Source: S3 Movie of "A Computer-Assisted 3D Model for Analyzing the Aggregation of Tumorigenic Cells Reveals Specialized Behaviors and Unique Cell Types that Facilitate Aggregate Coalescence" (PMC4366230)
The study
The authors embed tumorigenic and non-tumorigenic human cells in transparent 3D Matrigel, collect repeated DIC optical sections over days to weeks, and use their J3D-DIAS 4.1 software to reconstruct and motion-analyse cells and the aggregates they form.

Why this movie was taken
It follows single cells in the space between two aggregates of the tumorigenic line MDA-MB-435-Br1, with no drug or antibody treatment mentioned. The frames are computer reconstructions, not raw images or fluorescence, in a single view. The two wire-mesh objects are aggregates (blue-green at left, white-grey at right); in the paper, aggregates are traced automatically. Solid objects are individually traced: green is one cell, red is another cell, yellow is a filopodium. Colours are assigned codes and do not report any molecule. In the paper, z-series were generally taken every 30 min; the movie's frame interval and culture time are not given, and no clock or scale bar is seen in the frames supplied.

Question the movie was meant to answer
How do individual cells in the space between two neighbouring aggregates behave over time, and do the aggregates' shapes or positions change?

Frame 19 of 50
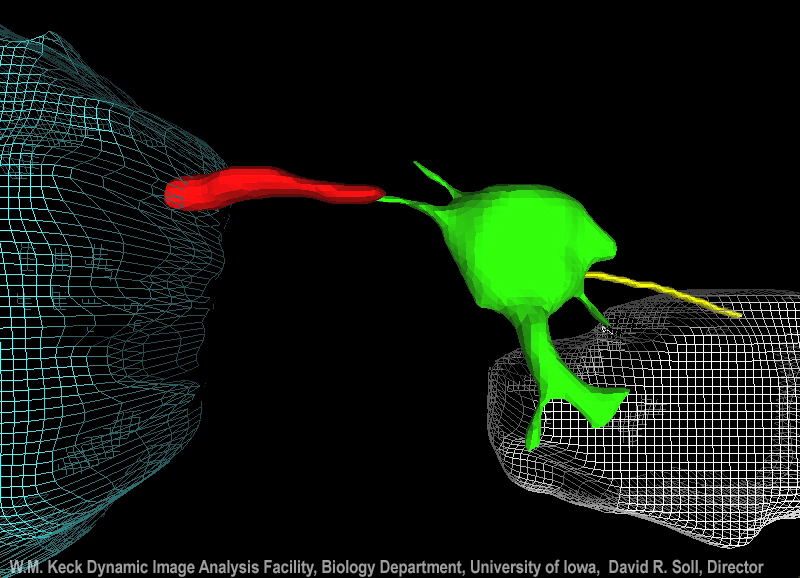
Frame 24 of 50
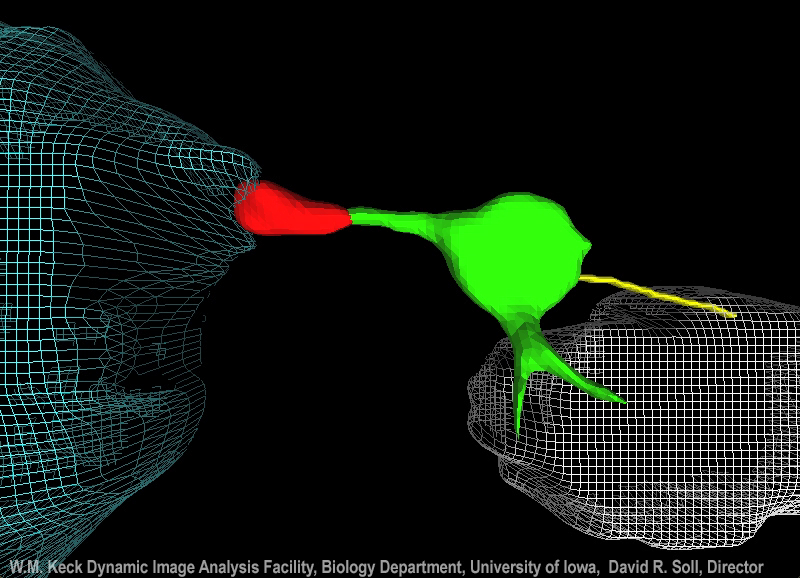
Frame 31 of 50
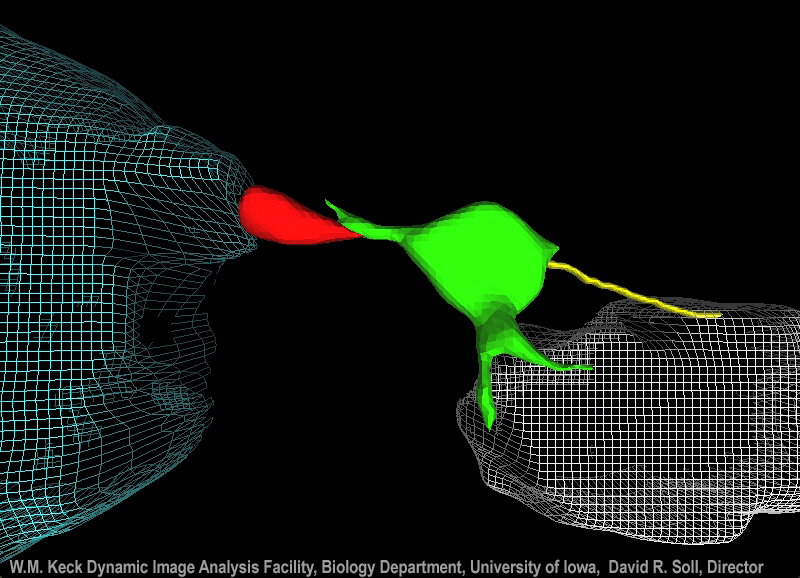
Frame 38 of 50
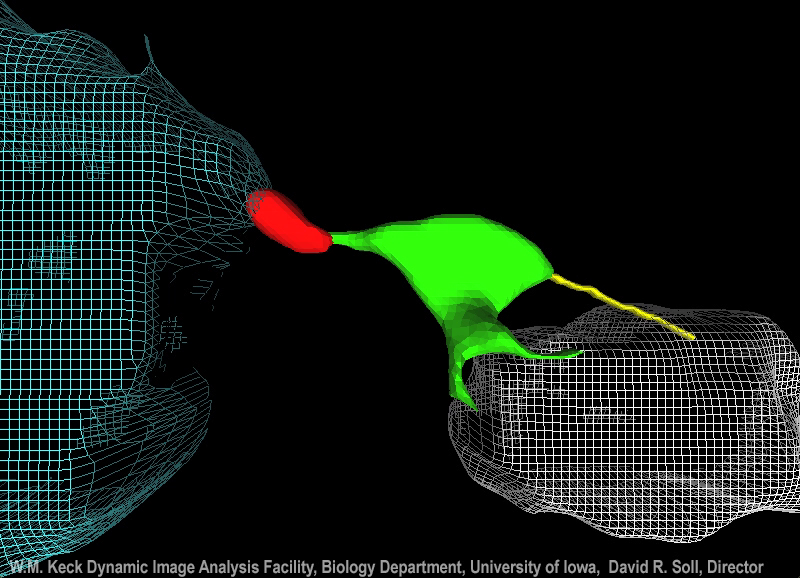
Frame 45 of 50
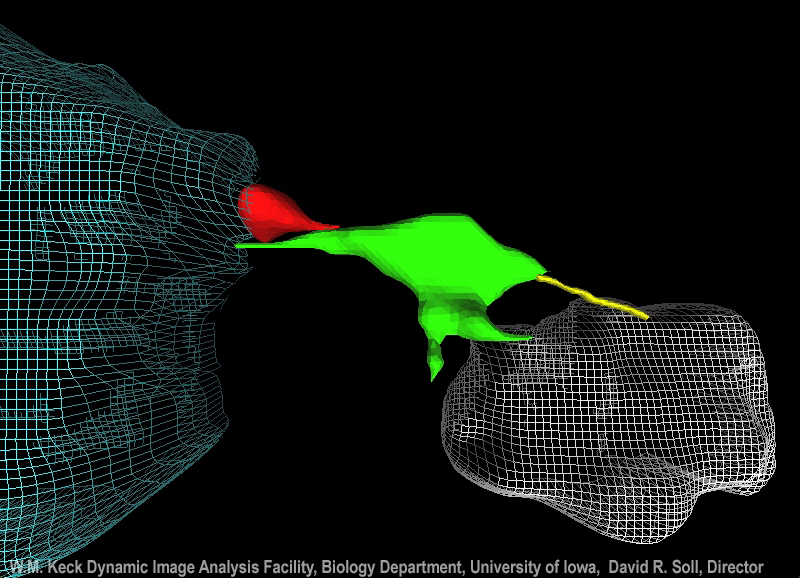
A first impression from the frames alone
The near aggregate's facing end advances mainly while the gap-side prong holds it, and stalls once the prong comes off. The frames show the prong overlapping the aggregate through frames 19-26 and 29-40, when most of the post-contact advance happens. At frame 27 the prong is missing and the facing end sits slightly back, although the two cells are still joined. By frames 41-43 the prong hangs clear, and from then on the end barely moves, even though the cell chain, the filopodium and the other prong remain. My inference is that this prong is the load-bearing coupling and that its attachment, more than cell-cell contact, gates displacement of the aggregate. Against this, the end also edges forward in frames 1-6 before any link, and frame 27 is a single frame that could be a tracing gap.

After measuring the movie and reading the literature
Bridging cell outruns the clump it stands on
In one recorded event, a bridging tumour cell moved faster than the cell clump it stood on, so that one foot came to hang clear of the clump's near end; that end slowed at about the same time, but nothing shows that the foot controlled the clump's movement.

What cannot be tested comes first. There is one event, one aggregate and one lasting loss of the prong, seen in one projection of computer tracings. Raw sections, depth, force and a cut prong are all missing, so cause stays open.

A large 'facilitator' cell stands on a small tumour-cell aggregate and links to a probe cell from a larger one. The first reader proposed that the foot nearest the gap carries the load: the aggregate's near end advances while the foot holds and stalls when it comes off.

The description is partly right. The foot overlaps the aggregate in all 21 frames the reader listed and lies clear in all ten frames 41-50. The extreme tip slows from 1.95 to 0.45 px per frame; the whole face slows only from 1.95 to 0.96, the same under nine segmentation settings. The change is weakly significant on a split chosen after looking (p 0.025-0.049).

The gate is not supported. The tip had already slowed in frames 31-41 with the foot on. Around frame 27 the tip is set back from 26 to 29, and the face is furthest back at 28, when the foot is drawn again. The face also advances before the cells meet, and measured overlap does not predict its steps (p 0.19-0.40). Some results favour the gate: reader-labelled tip steps give p=0.02, and the tip is furthest back at 27. After the foot comes clear, the outline's centre still shifts 1.9 px per frame, but I narrow that claim. Only 6-7 of 12 rear rows move clearly, all but one of the clear cases in the lower half; the upper rear, like the tip, hardly moves. The aggregate changes shape; continued travel as a body is not shown.

What is seen is that the facilitator outruns its aggregate. Its body moves 3.5-3.7 px per frame in frames 17-40 under four definitions, and its centre goes from 51-54 px behind the tip to level or ahead by 46-50. That suffices to explain why the foot loses overlap (inference). It does not prove what slowed the end, and face and cell steps are uncorrelated (r=-0.10).

The paper already reports anchoring and joint contraction that pulls the aggregate, and a melanoma study reports movement before cable formation. Neither passage scores individual feet. Cells were outlined by hand, so frame 27 may be a tracing gap. None of the three other movies has a facilitator. What is left as new is a small detail of one event.

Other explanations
(1) This prong gates aggregate displacement (first reader). For: end slows at 40-50 (p 0.025-0.049, split chosen after looking); reader-labelled tip steps p=0.02; tip furthest back at the prong-less frame 27; upper rear, level with the foot, also nearly still in 40-50. Against: tip already slower in 31-41 with prong on, face furthest back at 28 with prong drawn, advance at 1.1-1.6 px/frame before cell contact, no relation with measured overlap, lower rear still moving in. 1 lasting loss cannot separate it from elapsed time. About 0.12.
(2) Partial local unloading: the end relaxes when its foot leaves while other anchors hold. For: front slows, lower rear draws in. Against: 6 of 12 rear rows hardly move, so a pull on the whole body is not shown; rounding predicts the same. About 0.13.
(3) Tracing and segmentation noise. Cells are hand-outlined, filopodia drawn as lines, aggregates auto-detected by texture. For: tip and face step SD 5.0 and 4.1 px; frames 46-50 jitter by about 10 px; slope changes of at least 1.07 px/frame (either sign) occur in 30% of windows for 2 MoVi10 aggregates and 4.7% for 11 MCF-10A tracks with no traced bridging cell (overlapping windows, other scales). Against: the slowing spans 10 frames. About 0.10 overall; likely for frame 27. 
(4) Growth, rounding or matrix pull independent of the foot. For: advance before contact, shortening. Against: no volume or matrix data. About 0.10.
(5) Lost cell-cell contact causes the 26-29 set-back: rejected; a thread still reaches the red cell at 28.

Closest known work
Nearest: PMC4366230, the source (opened, passages): anchored facilitator pulls small aggregate by contraction. Left as new: only that, in 1 event, the facilitator overtakes the aggregate's end and a foot loses overlap as the end slows.
PMC5338862 (opened, passages): melanoma facilitator draws a small aggregate in; aggregate and facilitator moved before the cable formed, like the advance before contact here; under anti-CD44 one bridge failed and cells separated. No foot-by-foot account.
PMC10483614 (opened, passages): cancer clusters approach each other through actin-rich protrusions with myosin, possibly by soluble cues. No single-foot test.
PMC7374753 (opened, passages): lateral protrusions pull fibres, measured as force; fibroblasts on fibres, no aggregates.
PMC6590889 (opened, passages): fibroblast scaffolds speed coalescence. PMC3972096 (opened, passages): breast structures pull collagen and merge over time.
Seven searches returned no title or opening describing one foot gating aggregate motion; absence from these searches is weak evidence.

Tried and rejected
My earlier claim that the whole aggregate keeps moving after prong loss: narrowed, since only 6-7 of 12 rear rows move more than 1 px/frame. Overlap as proof of attachment: rejected, one 2D view. Extreme tip alone: replaced by the face mean, which softens the stall. Frame 27 as a natural experiment: rejected (set-back spans 26-29), though the tip is furthest back there. Break at 41: not selected by BIC. Cell-cell contact as better predictor: no relation, and the frame 28 gap was my filter's artefact. Step coupling of face and green body: r=-0.10, which does not support frame-by-frame pulling of the face by the cell. Outline centre before frame 39: unusable, rear cropped. Control in a check: rough, 2 usable MoVi10 tracks.

